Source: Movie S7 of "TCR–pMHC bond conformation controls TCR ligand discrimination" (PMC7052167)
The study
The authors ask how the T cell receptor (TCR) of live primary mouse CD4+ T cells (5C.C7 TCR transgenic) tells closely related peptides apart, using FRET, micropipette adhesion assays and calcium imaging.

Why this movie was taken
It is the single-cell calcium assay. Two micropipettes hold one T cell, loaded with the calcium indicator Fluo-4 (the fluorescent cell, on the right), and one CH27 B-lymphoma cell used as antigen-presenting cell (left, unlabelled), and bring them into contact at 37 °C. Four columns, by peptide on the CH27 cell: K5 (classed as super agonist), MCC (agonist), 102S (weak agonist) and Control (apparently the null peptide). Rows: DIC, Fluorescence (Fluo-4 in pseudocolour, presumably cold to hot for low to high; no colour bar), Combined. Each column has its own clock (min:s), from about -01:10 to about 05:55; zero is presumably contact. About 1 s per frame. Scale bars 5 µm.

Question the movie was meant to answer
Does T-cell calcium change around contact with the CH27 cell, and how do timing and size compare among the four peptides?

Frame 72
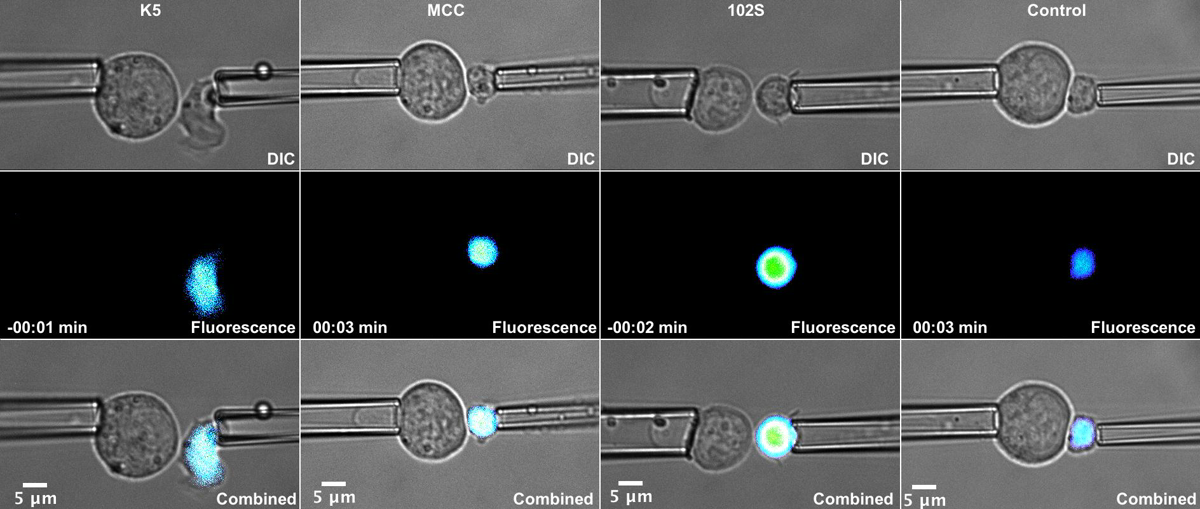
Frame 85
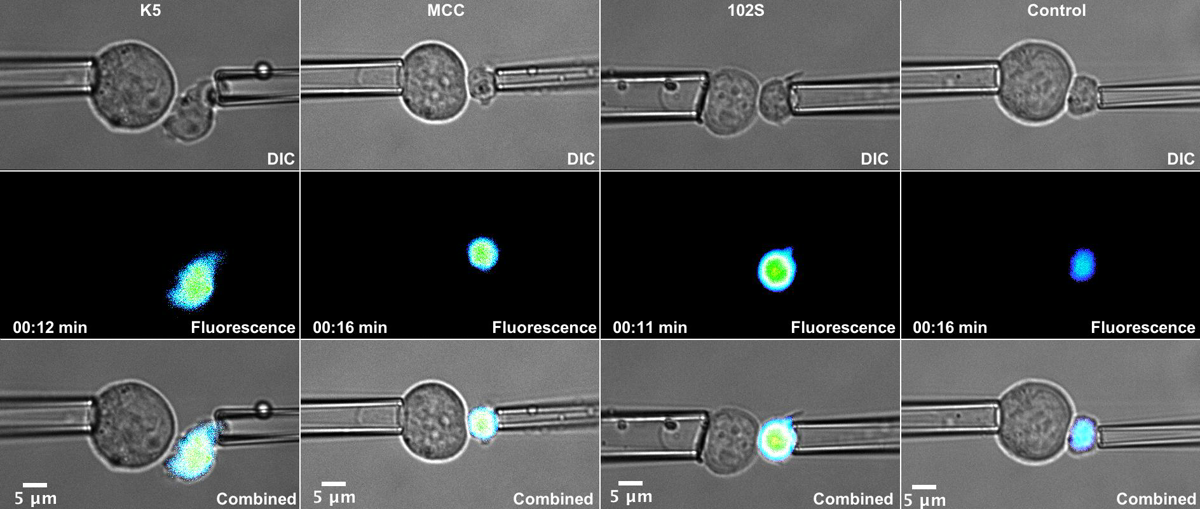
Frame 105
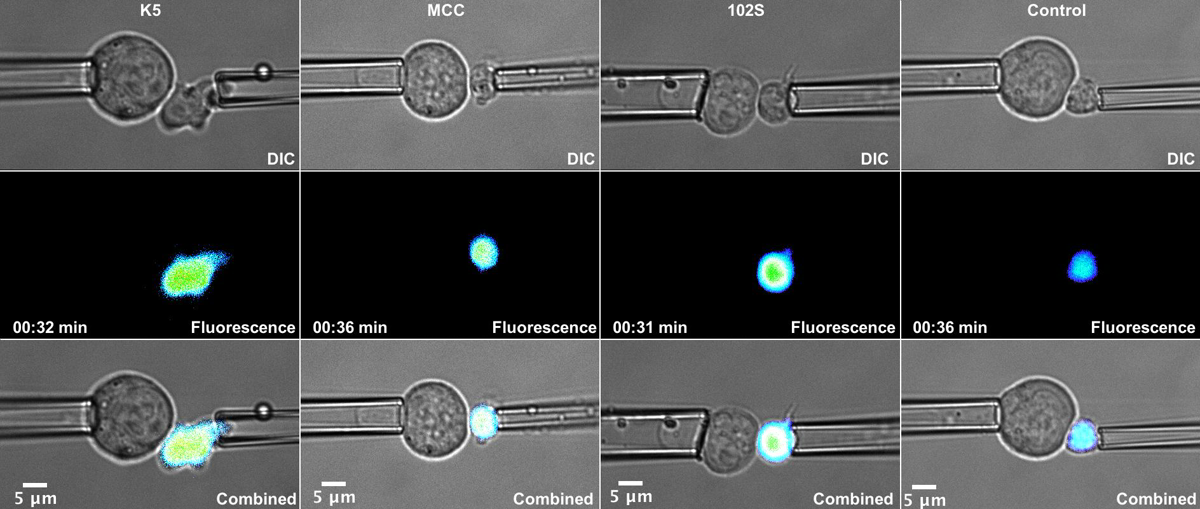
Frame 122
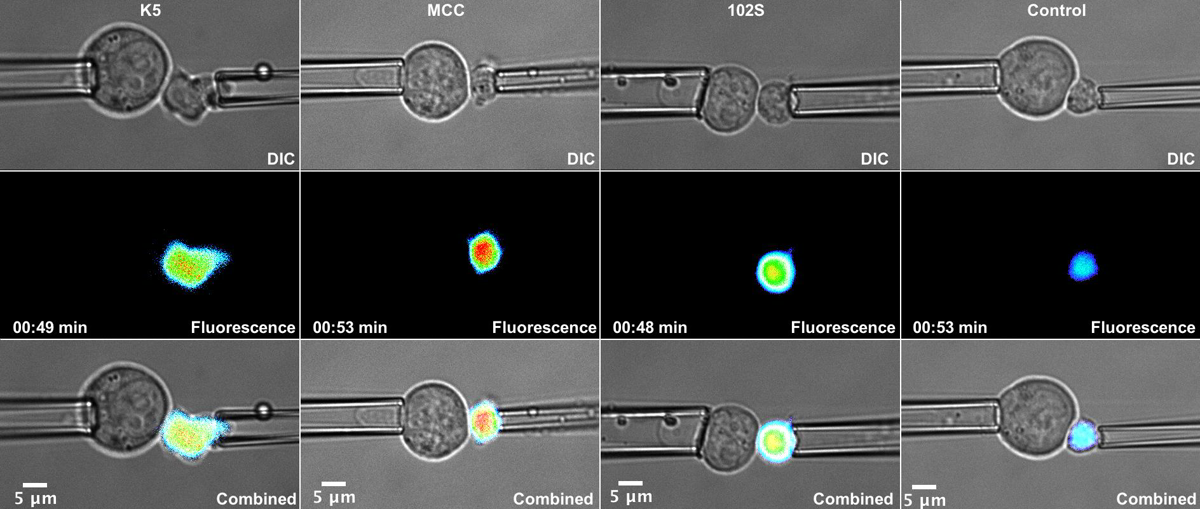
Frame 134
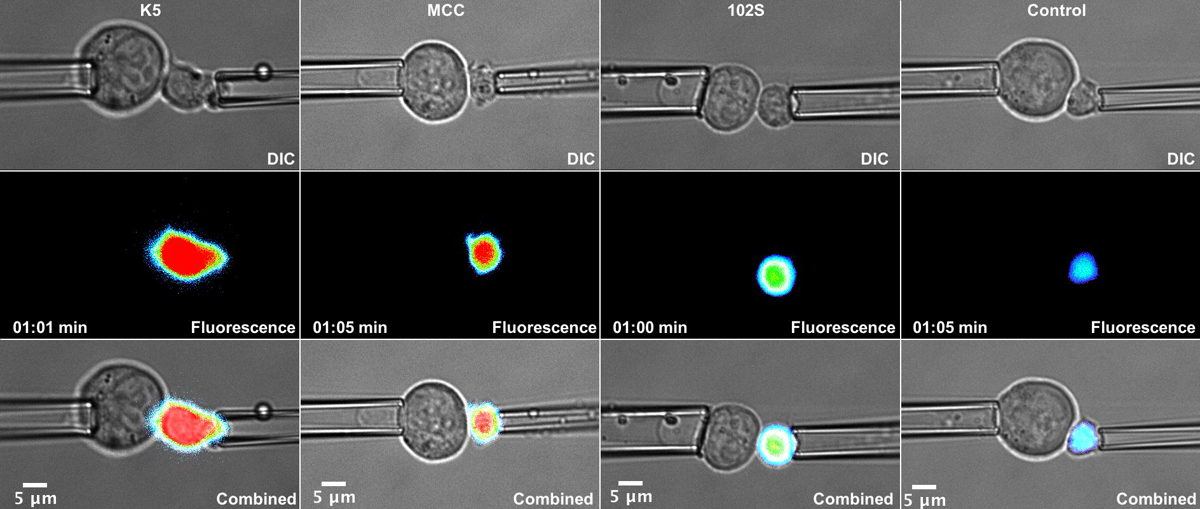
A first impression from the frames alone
A weak prelude and a dip come before the main calcium rise. The K5 cell rises from about 6 s, peaks near 25 s, falls to a minimum near 40 s, then surges at 48-53 s. The MCC cell gives small peaks near 22 and 30 s, falls to a minimum near 39 s, then jumps. The 102S cell gives a small transient near 48 s before its sustained rise at about 69 s. In general, store release followed by Orai1 entry can give two phases. Here the signal falls back almost to its start between them, which suggests (inference) an aborted first trigger followed by a stronger second one, for example when the contact firms up. The MCC and 102S bumps are close to the size of pre-contact fluctuations, so only K5 is convincing.

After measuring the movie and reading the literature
Small calcium bump before main rise, cause unproven
Before their large calcium rise, three T cells meeting a stimulating peptide each showed a smaller bump and dip, but the one cell meeting a null peptide showed a weaker bump at a similar time, so with one cell per peptide it cannot be said whether antigen, touch or ordinary flicker caused it.

First, what could not be tested: there is one cell per peptide, one null cell, one single-wavelength dye, and no calcium-free or channel-blocked run. Cause and mechanism are therefore untested.

What is seen is firm. A bump and dip follows contact in 4 of 4 T cells, and precedes a main rise in the 3 given a stimulating peptide. K5 rises from about 7 s, peaks at 25 s at 2.1- to 2.5-fold, falls back by about a third at 39 s, and surges at 48-53 s. MCC peaks at 22 and 30 s and dips at 38 s. 102S has a small bump at 49 s. Frame noise is at most 2.4% and no frames repeat.

The first reader suggested an aborted first trigger, then a stronger second one. Against this, the null cell also rises and falls, peaking at 28 s, and does so again at 128 s with no main rise. My first measurement made this null bump look as large as MCC's. A threshold-free measurement corrects that: complete-bump size in the cell core is 1.64 for K5, 1.49 for MCC, 1.22 for 102S and 1.23 for null. In all 4 cells the post-contact bump is larger than any complete bump before contact (1.05-1.24). So 102S is no different from null, while K5 and MCC stand above it. Those numbers speak against pure baseline flicker and keep an early antigen effect alive at about 25%.

Contact firming does not explain the order of events. In K5, contact width is steady through the dip, and calcium turns upward at 39-41 s, before the gap between the cells begins to close at 44-45 s. The gap then closes alongside the surge, so firming may help the surge or follow from it.

My preferred account, at about 55%, is peptide-independent change: fluctuation or a weak touch response. Weak pulses without antigen are published for primary naive CD4+ cells (PMC3784497, PMC6288997).

The paper plots the MCC, 102S and null bumps in Fig 5f without comment. Its K5 trace lacks the prelude and surges about 30 s earlier than the movie, and the K5 '0' panel of Fig 5e resembles movie clock 36-40 s. How that arose cannot be told from here. Figs 6 and 7a give only one calcium area per peptide; Fig S15 was not available. Many K5 and null pairs with a ratiometric dye would decide it.

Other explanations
1) Weak early antigen-driven transient, then the main rise, in K5 and perhaps MCC: about 25%. For: 2 of 2 stronger peptides exceed the null bump; timing after contact. Against: null also has a bump; one cell per peptide.
1a) The first reader's fuller version, an aborted trigger rescued when contact firms up: about 8% (within rival 1). For: in K5 the halo between the cells vanishes at about 45-60 s (half-change about 53 s), with the surge. Against: contact width steady (about 94-104 degrees) through the dip; calcium turns up at 39-41 s, before the interface begins to change at about 44-45 s. A contribution to the later 48-53 s surge is not excluded. Only 1 cell could be measured; MCC halo tracking failed.
2) Store release then Orai1 entry: about 10%, untested. It could be the mechanism of rival 1, but nothing in the movie separates the two sources.
3) Shape, focus or single-wavelength artefact: about 8% as main cause, possible contributor in K5, which swings and rounds up. Against: K5 signal does not follow DIC sharpness after contact (r=0.03) and the bump is in sum, mean and core. For: the K5 fluorescent outline grows and shrinks with the signal, which a single dye cannot separate.
4) Display or repeated-frame artefact: about 2%.

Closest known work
Nearest: PMC3784497 (opened, passages). Primary naive CD4+ T cells show spontaneous calcium oscillations without specific stimulation; about 20% give short weak pulses on presenting cells without antigen; antigen responses are oscillatory in more than 60%. Same: weak pulses with and without antigen. Different: naive 3A9 cells on COS-7, not 5C.C7 blasts, and no controlled contact time.
PMC6288997 (opened, passages): weak transient rises on cells without peptide, decay time about 46 s, possibly from contact with the presenting cell. Different: naive cells, long recordings.
PMC12955994 (not opened; abstract snippet): oscillating calcium in CAR T cells.
Left as new: only the contact-timed order bump, dip, surge in single 5C.C7 blasts, of which the MCC example is already plotted in Fig 5f.

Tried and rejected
Display noise and duplicate frames: none found. Loss of contact as cause of the K5 dip: contact width steady. Contact firming as the start of the second rise: it begins after the calcium minimum. DIC sharpness as driver of the K5 bump: r=0.03. My own first claim that the null bump equals the others: rejected by the threshold-free measure, which makes it clearly smaller than K5 and MCC. MCC halo tracking jumped and was not used. Literature searches returned no abstract describing prelude and dip as such; they cover openly licensed titles and abstracts only.

